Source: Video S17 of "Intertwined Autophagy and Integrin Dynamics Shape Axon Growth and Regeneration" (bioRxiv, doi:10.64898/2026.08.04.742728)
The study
The authors culture explants of dorsal root ganglia (DRG) from adult mice for three days on laminin, film vesicles in the distal axons, and test how autophagy and integrin trafficking relate to axon growth and regrowth after cutting.

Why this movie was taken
It belongs to a live-imaging check of drugs that act on autophagy. The text cites Videos S17 and S18 together for the untreated control and for 3-methyladenine (3-MA, 2.5 mM, 3 h), a drug used to block the formation of autophagosomes. S17 is probably the control, but the file does not say. The neurons carry a tandem RFP-EGFP-LC3B reporter. Autophagosomes show both colours and look yellow; autolysosomes, which are acidic, lose the green and look red only. Single panel, spinning disk confocal, 63× objective, about the last 100 µm of the axon, 1 frame per second for 2 min (clock 0 to 119 s). The scale bar is unlabelled, probably 10 µm as in the matching figure.

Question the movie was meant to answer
How many yellow and red-only vesicles are there in the distal axon, and how does each kind behave over two minutes?

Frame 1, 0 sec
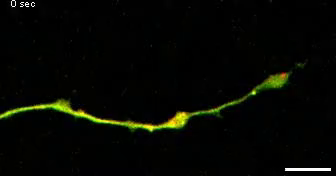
This is the distal end of an adult sensory axon, where autophagy packages worn proteins and organelles for removal. In neurons generally, autophagosomes form preferentially near the axon tip. LC3B, lipidated onto their membranes, marks them; dynein then carries them toward the cell body as they fuse with late endosomes and lysosomes and acidify. Acid quenches EGFP while RFP persists, so dual-positive puncta report autophagosomes not yet acidified and RFP-only puncta report autolysosomes. The movie asks how many of each this axon holds and whether they travel, jitter or stay put, as a reference for blocking autophagosome formation with 3-MA, if this is indeed the control.

At the start, the axon ends in a compact, club-shaped growth cone with a faint thin extension ahead of it, and carries swellings and short side protrusions along the shaft. Both fluorophores fill the shaft, probably as soluble, unlipidated LC3B, which makes individual vesicles hard to count. The clearest RFP-rich spot sits at the front of the growth cone, a candidate autolysosome at the very tip. A compact dual-positive spot at the growth-cone neck could be an autophagosome or a small pocket of cytoplasm. The large mid-shaft swelling holds mixed, RFP-rich patches, possibly clustered vesicles, although the RFP rim along one shaft edge suggests slight channel misalignment. Motility cannot be judged yet.

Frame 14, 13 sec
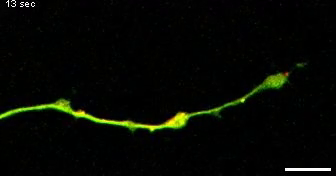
The axon is carrying a vesicle away from its tip: the dual-positive spot at the growth-cone neck is probably an autophagosome that has begun retrograde transport. It stays put for the first 5 seconds, then moves steadily down the thin shaft, covering about 3 µm by 13 s if the bar is 10 µm. That is roughly 0.35 µm/s, a speed and direction that fit dynein pulling along microtubules. Its compact shape as it moves favours a vesicle over the pocket of cytoplasm suggested earlier. EGFP remains visible in it, so it has probably not strongly acidified.

A second, fainter vesicle runs the same way farther back, from one side protrusion past the next proximal to the mid-shaft swelling, covering about 5 µm between 6 and 13 s at 0.7 µm/s. It carries RFP and some EGFP, but the bright shaft hides its exact stage.

The RFP-rich candidate autolysosome behaves differently, creeping only about 1 µm to the front edge of the growth cone. A spot just distal to the proximal swelling stays in place with both fluorophores, so it may be a stationary vesicle or a small bulge. The patches in the large mid-shaft swelling change without a traceable path and cannot yet be counted.

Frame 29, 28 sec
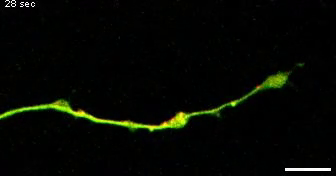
The growth cone releases its RFP-rich candidate autolysosome. It lingers at the front edge until 24 s, then appears inside the growth cone at 26 s and in the neck at 28 s, leaving little RFP at the front. It is visible in every second of this run, so it is probably one vesicle, which travels nearly 8 µm in 4 s, about 2 µm/s. That is fast but within dynein's range, and suggests it switched from tethering or weak motor engagement at the tip to a microtubule-based run. If it matured where it was waiting, acidification can occur at the axon tip, before transport; it could also have reached the tip already acidic.

The dual-positive autophagosome now moves in steps, pausing at 16–20 s, advancing another 1.7 µm by 24 s and pausing again, probably through motor detachment, opposing kinesin or an obstacle. It keeps its EGFP. In the mid-shaft swelling, RFP-rich patches resolve into a few spots along its proximal slope, supporting clustered autolysosomes; one of these slides nearly 2 µm proximally between 24 and 28 s. The dual-labelled spot near the proximal swelling stays put.

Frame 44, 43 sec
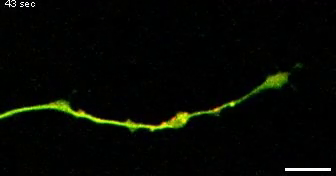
The RFP-rich autolysosome reverses before leaving the distal axon. It enters the shaft and stops at 29–31 s, then turns round, reaching the growth-cone neck at 33 s and the front by 36 s, about 1.7 µm/s outward, suggesting kinesin. It turns again and runs proximally, reaching the neck side at 38–39 s, the shaft by 40 s and a point proximal to the dual-positive autophagosome by 43 s. At roughly 2.5 µm/s, that is fast for dynein if the bar is 10 µm. A single RFP-rich spot can be followed second by second through both turns, so one vesicle shuttling is more likely than several trading places.

The autophagosome stays paused with its EGFP intact while this vesicle passes it, so the shaft is not fully blocked and the pause probably reflects weak motor engagement or tethering. An RFP-rich vesicle beside the mid-shaft swelling moves about 2 µm proximally by 34 s and returns by 41 s, while the dual-labelled spot near the proximal swelling stays put: autophagic vesicles here differ widely in motility.

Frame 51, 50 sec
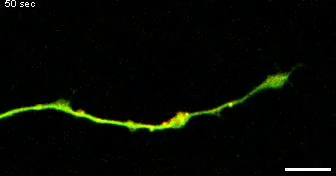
The fast RFP-rich autolysosome continues toward the cell body and reaches the mid-shaft swelling. It barely advances until 44 s, then runs along the thin shaft to the swelling's distal edge by 46 s, about 5 µm in all. At roughly 2 µm/s, peaking higher, this fits a fast dynein-driven run. From 48 s no separate RFP spot remains in the shaft. It has probably stopped in or beside the swelling, or is crossing it unseen among the RFP-rich spots there. In axons generally, swellings can hold organelles and disordered microtubules, which might slow a vesicle here.

The RFP-rich vesicles on the swelling's proximal slope only jitter. Farther back, a weak vesicle carrying both fluorophores leaves the proximal swelling toward the cell body, moving about 2.5 µm between 46 and 50 s. The dual-positive autophagosome near the growth cone keeps its EGFP and remains paused until 49 s, with a proximal shift of less than 0.5 µm by 50 s that is too small to call a new run.

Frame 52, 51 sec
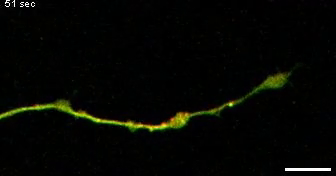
The axon's vesicles largely hold their positions over this second, and no clear transport run is visible. The EGFP signal drops by about a quarter to a third along the shaft, swellings and growth cone together, with a smaller fall in RFP, leaving the axon dimmer and relatively richer in RFP. Acidification would quench EGFP vesicle by vesicle, inside closed compartments, and could not dim the soluble reporter everywhere within 1 s. The axon stays sharp, so a change in illumination is more likely than defocus, and the stronger RFP rim along one edge of the shaft should not be counted as new autolysosomes.

The dual-positive autophagosome stays where it was at 50 s and still stands out in EGFP, so it remains paused and probably not strongly acidified. With the soluble reporter dimmer, another compact dual-positive spot stands out in the proximal shaft, between the proximal swelling and the side protrusions, a candidate second autophagosome. The two RFP-rich spots on the mid-shaft swelling's proximal slope and the spot at its distal shoulder also stay put, so the fast autolysosome's identity within the cluster remains unresolved.

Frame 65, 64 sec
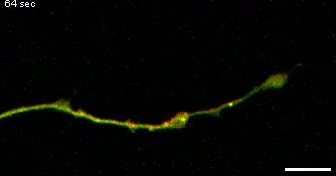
An RFP-rich vesicle, probably an autolysosome, emerges on the proximal side of the mid-shaft swelling, runs toward the cell body and turns back. From 53 to 55 s it pauses in the shaft, then covers about 5.5 µm in 4 s, passing the next side protrusion by 58 s and stopping beyond it at 59–61 s. At about 1.4 µm/s this fits a brief dynein-driven run. By 64 s it has come back about 2.5 µm to the protrusion, suggesting kinesin engagement. It may be the fast autolysosome that entered the swelling from the other side at 46 s, though its crossing is hidden. The two autolysosome candidates on the swelling's proximal slope remain in place, arguing against either having left.

In the proximal shaft, the weak dual-labelled vesicle continues slowly toward the cell body, about 3 µm by 60 s, then pauses. The dual-positive autophagosome near the growth cone gains no more than about 0.5 µm and keeps its EGFP; the compact dual-positive spot in the proximal shaft does not move at all. A third stands out inside the mid-shaft swelling, clearest from about 60 s and fixed in place, a candidate stationary autophagosome. The growth cone does not advance.

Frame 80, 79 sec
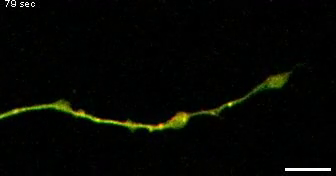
The axon sends an RFP-rich vesicle, probably an autolysosome, outward from the mid-shaft swelling and then turns it back short of the growth cone. It appears at the swelling's distal edge at 72 s, beside the next side protrusion at 74 s, and just proximal to the paused dual-positive autophagosome at 76 s. That is about 5 µm in the first 2 s, roughly 2.6 µm/s, then about 1 µm/s. The direction suggests kinesin, although the first stretch is fast for it. It stops about 1.5 µm short of the autophagosome and reverses, returning about 4 µm toward the swelling by 78 s at 2 µm/s, now probably dynein-driven; at 79 s it is faint in the same stretch of shaft. It may be the vesicle that had been shuttling proximal to the swelling, which is last distinct there at 68–69 s, so the swelling does not trap it for long.

The dual-positive autophagosome stays paused with its EGFP intact, and the other dual-positive spots hold still. An RFP-rich spot on the swelling's proximal slope lies about 1 µm closer to the cell body by 79 s. The weak dual-labelled vesicle in the proximal shaft makes a last step of under 2 µm and stops by about 71 s.

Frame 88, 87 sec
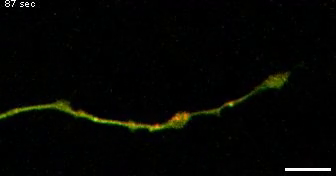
An RFP-rich vesicle, probably an autolysosome, shuttles along the thin shaft just distal to the mid-shaft swelling and then probably enters it. It lies a few micrometres beyond the swelling at 80–81 s, at its distal edge by 82–83 s, about 2.5 µm outward again at 84 s and back at the edge at 85 s, consistent with dynein and kinesin alternating on one vesicle, although two could be trading places. From 86 s the shaft spot is gone and a compact RFP-rich spot has brightened inside the swelling, which fits its arrival there. By 87 s EGFP and RFP both fall along the whole axon, so the broader RFP-rich look of the swelling is better explained by changed illumination or focus than by new acidification.

No RFP-rich spot reaches the growth cone. The dual-positive autophagosome stays paused with detectable EGFP. The autolysosome candidate on the swelling's proximal slope shifts nearly 1 µm toward the cell body between 84 and 87 s.

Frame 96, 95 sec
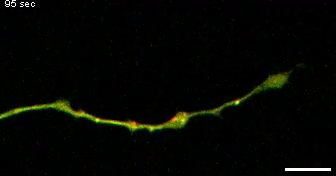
One RFP-rich vesicle, probably an autolysosome, leaves the cluster near the mid-shaft swelling and travels toward the cell body. Likely the one that had started shifting by 87 s, it slides from beside one side protrusion to the next, about 5 µm in 8 s. Its speed is uneven: roughly 0.5 µm/s until 91 s, about 1.4 µm between 91 and 92 s, then slower again, consistent with intermittent dynein pulling. A second RFP-rich spot moves from inside the swelling down its proximal slope, about 2 µm by 94 s, and mostly returns by 95 s. It is as strongly RFP-rich as the shuttling vesicle and appeared with it, so it may be that vesicle still reversing inside the swelling; opposing motors or a tether could do this.

The dual-positive autophagosome ends its long pause in the reverse direction, drifting about 1.5 µm toward the growth cone by 92 s and stopping, probably moved by kinesin. It was therefore not immovably anchored, and its retained EGFP argues against strong acidification. The swelling's broad RFP-rich look recedes as EGFP and RFP recover along the axon, again arguing against new acidification.

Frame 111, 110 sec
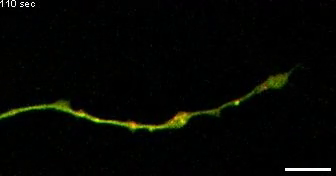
An RFP-rich vesicle, probably an autolysosome, runs from the mid-shaft swelling toward the axon tip. It emerges at the swelling's distal edge at 104 s, passes the dual-positive autophagosome at 107 s, and reaches the growth-cone neck at 109–110 s. It is visible in every second, so one vesicle is likely; it covers about 13 µm by 108 s at roughly 3 µm/s, then nearly 5 µm more by 110 s. The direction suggests kinesin, but the speed is unusually high for it, if the bar is 10 µm. Its likely source is the RFP-rich spot on the swelling's proximal slope, which makes a second excursion of about 2 µm toward the cell body at 97–101 s and has left the slope by 102 s. The reversals there would then belong to a motile vesicle with both motors engaged, rather than to one held by a tether.

The autophagosome stays paused with its EGFP retained as the vesicle passes, so its earlier outward drift did not become a run. The RFP-rich vesicle that had travelled proximally now lingers beside the side protrusion, edging back about 1 µm. The dual-positive spots in the swelling and proximal shaft stay put.

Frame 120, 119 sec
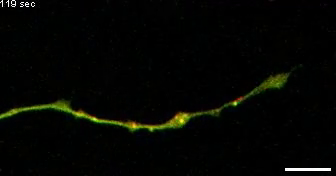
The RFP-rich vesicle, probably the autolysosome that had just run toward the tip, reverses at the growth-cone neck and heads back toward the cell body. It lingers in the neck until 116 s, moves about 3 µm by 118 s and another 2 µm by 119 s, accelerating from about 1.5 to over 2 µm/s. This suggests dynein taking over from kinesin. It ends beside the dual-positive autophagosome, but one frame of contact cannot separate passing from docking.

That autophagosome stays paused with its EGFP retained. A second dual-positive spot persists in the mid-shaft swelling and a third in the proximal shaft, making stationary autophagosomes there more likely than flicker. The RFP-rich vesicle at the side protrusion holds position.

Over two minutes, the axon shows about three distinct autophagosome candidates, one moving briefly and two stationary, a weaker dual-labelled vesicle that moved proximally and stopped, and a few autolysosome candidates. Most of the fast runs could belong to one RFP-rich vesicle that shuttled repeatedly between the tip and the shaft beyond the swelling. Clustering prevents an exact count, and the growth cone does not advance.

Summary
This distal sensory axon handles autophagic cargo with vesicles at different stages of acidification. The tandem LC3B reporter keeps EGFP in unacidified autophagosomes, while RFP-rich puncta are probably autolysosomes. One autophagosome left the growth-cone neck at about 5 s, moved some 5–6 µm toward the cell body in steps, and paused from about 24 s. It drifted about 1.5 µm back toward the tip by 92 s and stayed there, EGFP retained. Two further dual-positive spots, in the proximal shaft and the mid-shaft swelling, stayed put, while a weaker one left the proximal swelling and moved about 8 µm proximally (46–71 s). Its mean speed, about 0.3 µm/s, is close to retrograde LC3 vesicles in rat optic nerve, 0.46 µm/s (PMC11134632). An RFP-rich vesicle was much faster and bidirectional: from tip to shaft, back to the tip and on to the swelling (24–46 s), proximal to the swelling and back (53–68 s), outward and back (72–85 s), then to the neck and back (104–119 s), probably as dynein and kinesin alternated. These runs could all belong to one vesicle, hidden only while inside the swelling. EGFP dropped abruptly at 51 s and stayed lower, with RFP falling less, and both dipped again near 87 s; illumination or focus, not acidification, probably explains this. The growth cone did not advance.

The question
The movie answers partly. I count three clear dual-positive spots: one near the growth cone (0–119 s), which moved and then mostly paused; one in the proximal shaft (distinct from about 51 s) and one in the mid-shaft swelling (clearest from about 60 s), both stationary. A fourth, weaker dual-labelled vesicle moved proximally, and a static spot beside the proximal swelling may be a vesicle or a bulge. RFP-rich candidates number roughly two to four: a fast shuttling one, one that left the mid-shaft slope for a side protrusion (87–97 s), and perhaps one or two more within the swelling. Soluble reporter, clustering, channel offset and lost tracks prevent an exact count or proof that these are strictly RFP-only. One axon, treatment unconfirmed, cannot show a 3-MA effect.

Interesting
1. An RFP-rich vesicle repeatedly ran toward the tip (31–36, 72–76, 104–110 s) but turned back each time. In other neurons, degradative lysosomes from the cell body are delivered to distal axons, where they meet autophagosomes (reviewed in PMC8932522), so this could be an autolysosome patrolling the tip to degrade cargo locally. I am fairly sure of the direction, and moderately sure that one vesicle made each run, but less sure of speeds above 2–3 µm/s, which depend on the unlabelled scale bar. Faster simultaneous two-channel imaging with LAMP1 and a cathepsin probe, plus kinesin inhibition, would test this.

2. An RFP-rich vesicle passed the paused autophagosome at about 42 s and 107 s, stopped just short of it at 76 s, and lay beside it at 119 s, yet EGFP persisted. Contact may not suffice for fusion, or these vesicles may not be fusion partners. Confidence is low, since overlap is not contact. Super-resolution imaging with a lysosome marker and syntaxin-17 would help.

3. Vesicles lingered at the mid-shaft swelling and side protrusions, and an RFP-rich spot made out-and-back excursions of about 2 µm on the swelling's slope (91–95, 97–101 s) before a vesicle left toward the tip at 104 s. This may be the shuttling vesicle reversing on disordered microtubules rather than one held by a tether. I am fairly sure of the pausing, not its cause. EB3 imaging and correlative electron microscopy could test it.

